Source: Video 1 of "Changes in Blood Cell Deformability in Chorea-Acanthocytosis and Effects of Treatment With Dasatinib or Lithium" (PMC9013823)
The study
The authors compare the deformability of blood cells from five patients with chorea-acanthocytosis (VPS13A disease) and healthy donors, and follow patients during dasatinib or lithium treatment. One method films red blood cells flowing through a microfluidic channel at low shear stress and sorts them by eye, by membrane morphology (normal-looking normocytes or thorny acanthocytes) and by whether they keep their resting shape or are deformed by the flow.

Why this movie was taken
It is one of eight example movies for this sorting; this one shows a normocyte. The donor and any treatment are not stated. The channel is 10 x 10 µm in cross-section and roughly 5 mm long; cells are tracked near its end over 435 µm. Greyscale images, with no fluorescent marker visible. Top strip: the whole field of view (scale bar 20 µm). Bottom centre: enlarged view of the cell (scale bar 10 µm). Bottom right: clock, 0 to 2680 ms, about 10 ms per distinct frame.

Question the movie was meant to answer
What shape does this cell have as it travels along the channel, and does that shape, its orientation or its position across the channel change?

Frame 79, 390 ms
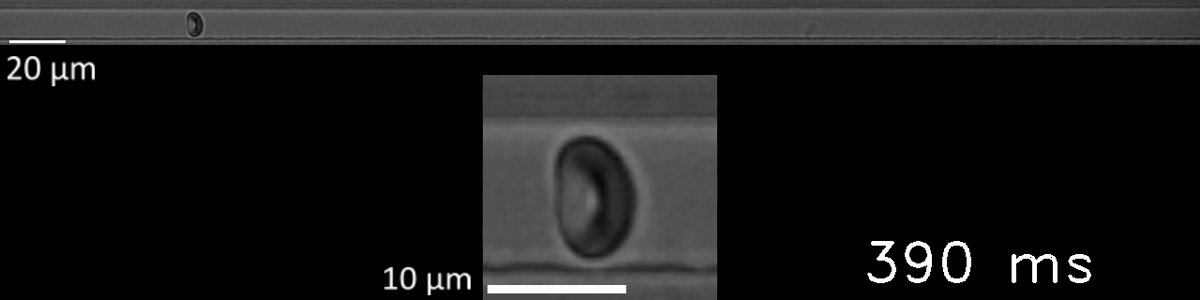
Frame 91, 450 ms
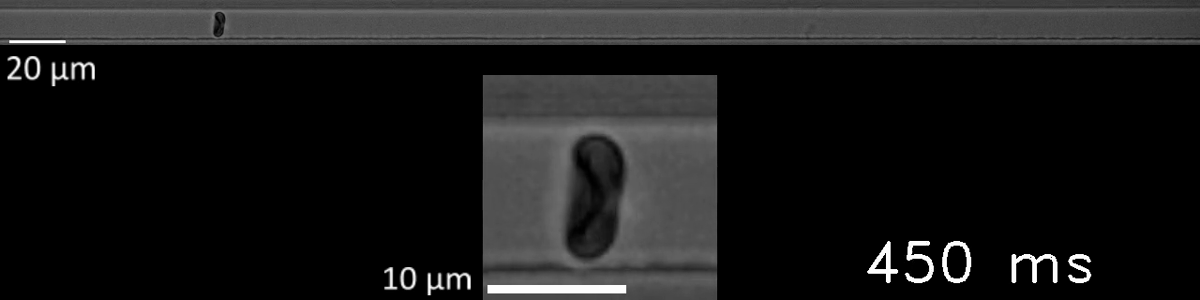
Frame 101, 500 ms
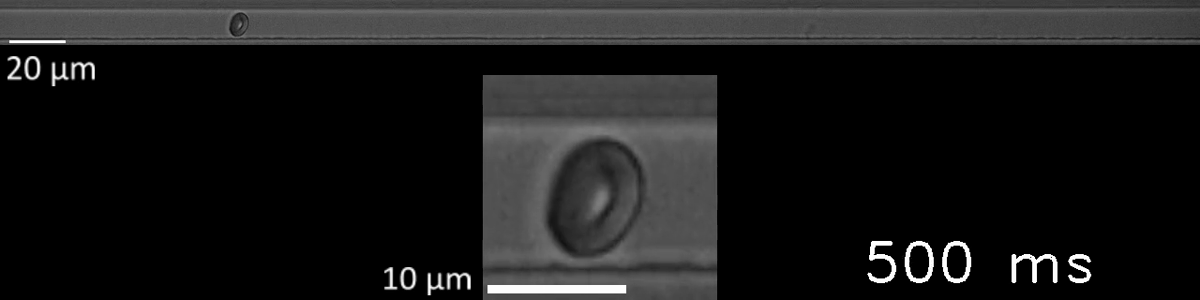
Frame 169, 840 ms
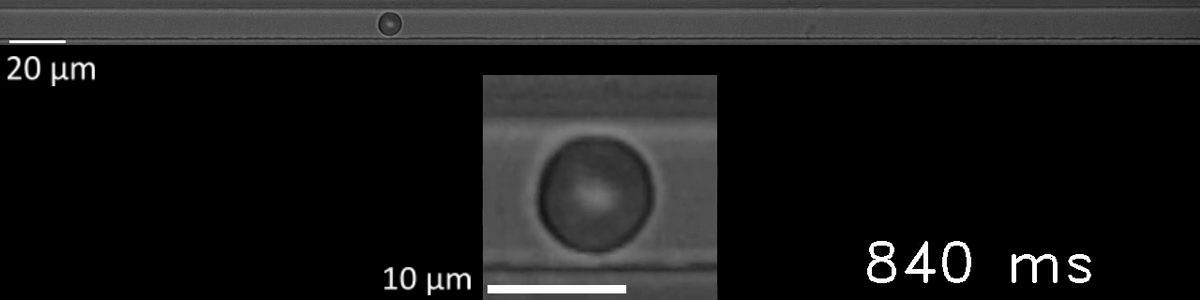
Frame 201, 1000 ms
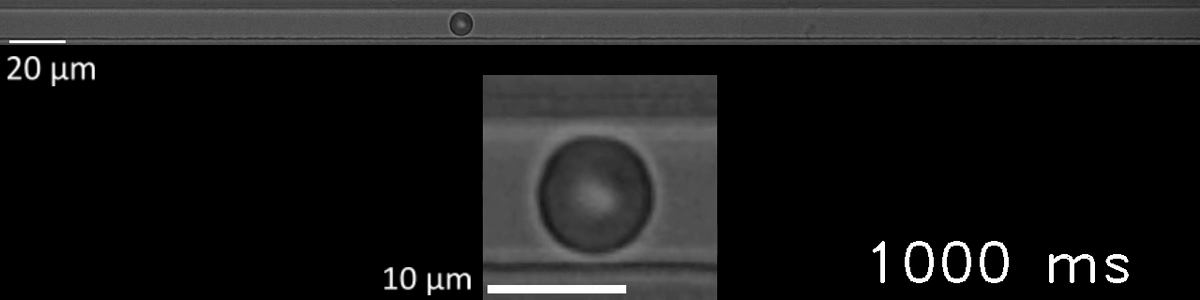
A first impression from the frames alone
Odd and even half-turns look different, a possible fingerprint of two unequal faces and a fixed rim irregularity. At 380-390 ms and 2065-2100 ms the cell shows a curved dark crescent, a pale rear half and a flatter rear edge. At the same phase of the second turn (1225-1250 ms) it shows a straight oblique crease and a slightly flattened front instead. Inference: a rim feature fixed in the membrane should swap ends every half-turn and return after a full turn, whereas flow-induced cupping should stay at the same end. The alternation therefore favours a permanent shape asymmetry, such as one deeper dimple, carried by a near-rigid body, and a true period of about 1.7 s. A flattened front just after the second edge-on view (about 1350-1450 ms) does not fit one flat spot simply, so there may be more than one, or some real bending.

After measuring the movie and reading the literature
Tumbling red cell looks different on alternate half-turns
One disc-shaped red cell tumbling down a narrow channel looks slightly different on odd and even half-turns just before it is seen edge-on, but not just after, and a slightly oval or tilting disc explains this at least as well as the proposed unequal dimples, which its edge-on profiles do not show.

The claim is tested on one cell, with three edge-on passages and four face views, and two measurements go against any simple body-fixed fingerprint. Leaving edge-on, the turns do not alternate: correlations are 0.939 (1-2), 0.938 (1-3) and 0.913 (2-3). And the cell is not strictly rigid in outline: its longest diameter is about 3-7% greater edge-on than in mid face view, in three of three passages and with three contour definitions, from edge optics or slight bending.

The first reader is right about the approach. The disc drifts at about 0.15 mm/s and is edge-on at 435, 1300 and 2140 ms. Before passages 1 and 3 it shows a curved dark band and a flattened rear; before passage 2 a straighter, oblique band. Matched by projected width, turns 1 and 3 correlate best at seven of seven widths: 0.970, against 0.928 and 0.926.

What belongs to the body? At matched mid face view the oblique outline component alternates in four of four views (+2.43, -0.80, +2.43, -0.58% of radius), as an oval disc seen from alternate sides would. Near edge-on it does not: it is negative in every view measured early and positive in every view late, as tilt would give. Tilt at edge-on also differs, from -2 to +8 degrees.

The flattened edge averages rear-flat in four of four face views (1.32, 0.55, 1.27, 0.54%), so most of it keeps to the rear, through flow or imaging; which is untested. A brief front flattening after passage 2 appears in two of three contours, as the reader noted. One deeper dimple should show in front at passage 2; no clear front-deep profile is seen there, though a small inequality is not excluded.

No other opened movie repeats the sequence (0 of 4): Video2's normocyte never turns edge-on, and the others are thorny or deformed cells.

The source paper uses the movie as an example of an undeformed normocyte. Figure 1 and Supplementary Figures 1 and 2 plot only deformation probabilities and growth rates. The nearest paper opened, PMC8767062, already describes rigid-like tumbling with rocking and precession; only the turn-by-turn comparison is added.

Best account, about 55%: near-rigid tumbling of a slightly oval disc with changing tilt and a weak rear flattening. Unequal dimples, about 10%. Four views order by parity by chance one time in three, so a full-turn fingerprint needs a longer track.

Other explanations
1. Permanently unequal dimples (the reader's reading), about 10%. For: turns 1 and 3 match on 7 of 7 approach widths. Against: no alternation on departure, and the deeper side should move to the front in turn 2. Rear/front depth in the tilt-corrected frames nearest edge-on: 6.7-5.0/1.9-2.0 px (turn 1, frames 88-89), 3.3-1.4/1.7-2.0 (turn 2, 261-262), 5.0-3.8/2.6-2.1 (turn 3, 429-430). No clear front-deep profile in turn 2; the front excess at frame 263 (0.2/3.5) is what a cell just past edge-on also gives. Rear depth is smaller in turn 2, so a small inequality is not excluded.
2. One fixed rim flat that swaps ends, about 5%. For: brief front flattening after edge-on 2 in two of three contours; flatness larger on odd faces. Against: face-view averages are rear-flat in 4 of 4 views with all three contours.
3. Rocking or precession of a symmetrical disc alone, about 15%. For: rigid-like orbiting with rocking is established (PMC8767062); tilt differs between turns; oblique component keeps one sign before and the other after edge-on. Against: tilt at edge-on runs steadily, not alternating; an exact face-on crossing should turn the long axis through the horizontal, not seen (inference).
4. Real bending during the turn, about 10%. For: longer edge-on than face-on in 3 of 3 passages. Against: half-turns stay regular and the disc returns to the same form.
5. Imaging artefact only, about 5%. The dark-front/pale-rear shading reverses after each of 3 edge-on views, so it follows tilt, and it may add to the constant rear-flat term or edge-on lengthening. It does not by itself give turn-to-turn differences.

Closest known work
PMC8767062 (nearest paper opened; passages read): discocytes at low shear move like rigid bodies, tumbling and flip-flopping with precession, rocking between plus and minus an orbital angle seen on edge. Same: rigid-like half-turns with changing tilt. Different: wide chamber, linear shear, viscous medium. Left as new: only the turn-by-turn comparison of one cell in a 10 x 10 µm channel (approach alternates, departure does not); the passages read do not compare the two faces.
PMC6021115 (search listing only): slipper and croissant shapes in microcapillary flow; deformed shapes.
PMC9132841 (search listing only): model of stomatocyte, discocyte and echinocyte flow.
Reichel et al. 2019, cited by the source for shapes in this channel type, was not found by search and not read.

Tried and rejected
Duplicate frames: none. First matching hit its 15-degree rotation limit on departure and was repeated to 40 degrees. Up-down mirrored matching was worse in the mean for every pair. Left-right mirrored outlines matched worse than direct ones at approach between turns 1 and 2 (2.7-7.1% against 2.2-3.1%) and between turns 2 and 3, against simple end-swapping, though foreshortening and tilt also enter. On departure the mirror was also worse except for a few of the narrowest pairs. Dark-band fits on departure and at wide projections were mostly too noisy to use. Dimple depths away from exact edge-on were discarded because the pale half breaks the threshold. Whole-view averages of the oblique component (+3.3, -1.1, +2.2, -1.0%) mix different phases and were replaced by phase-matched values.

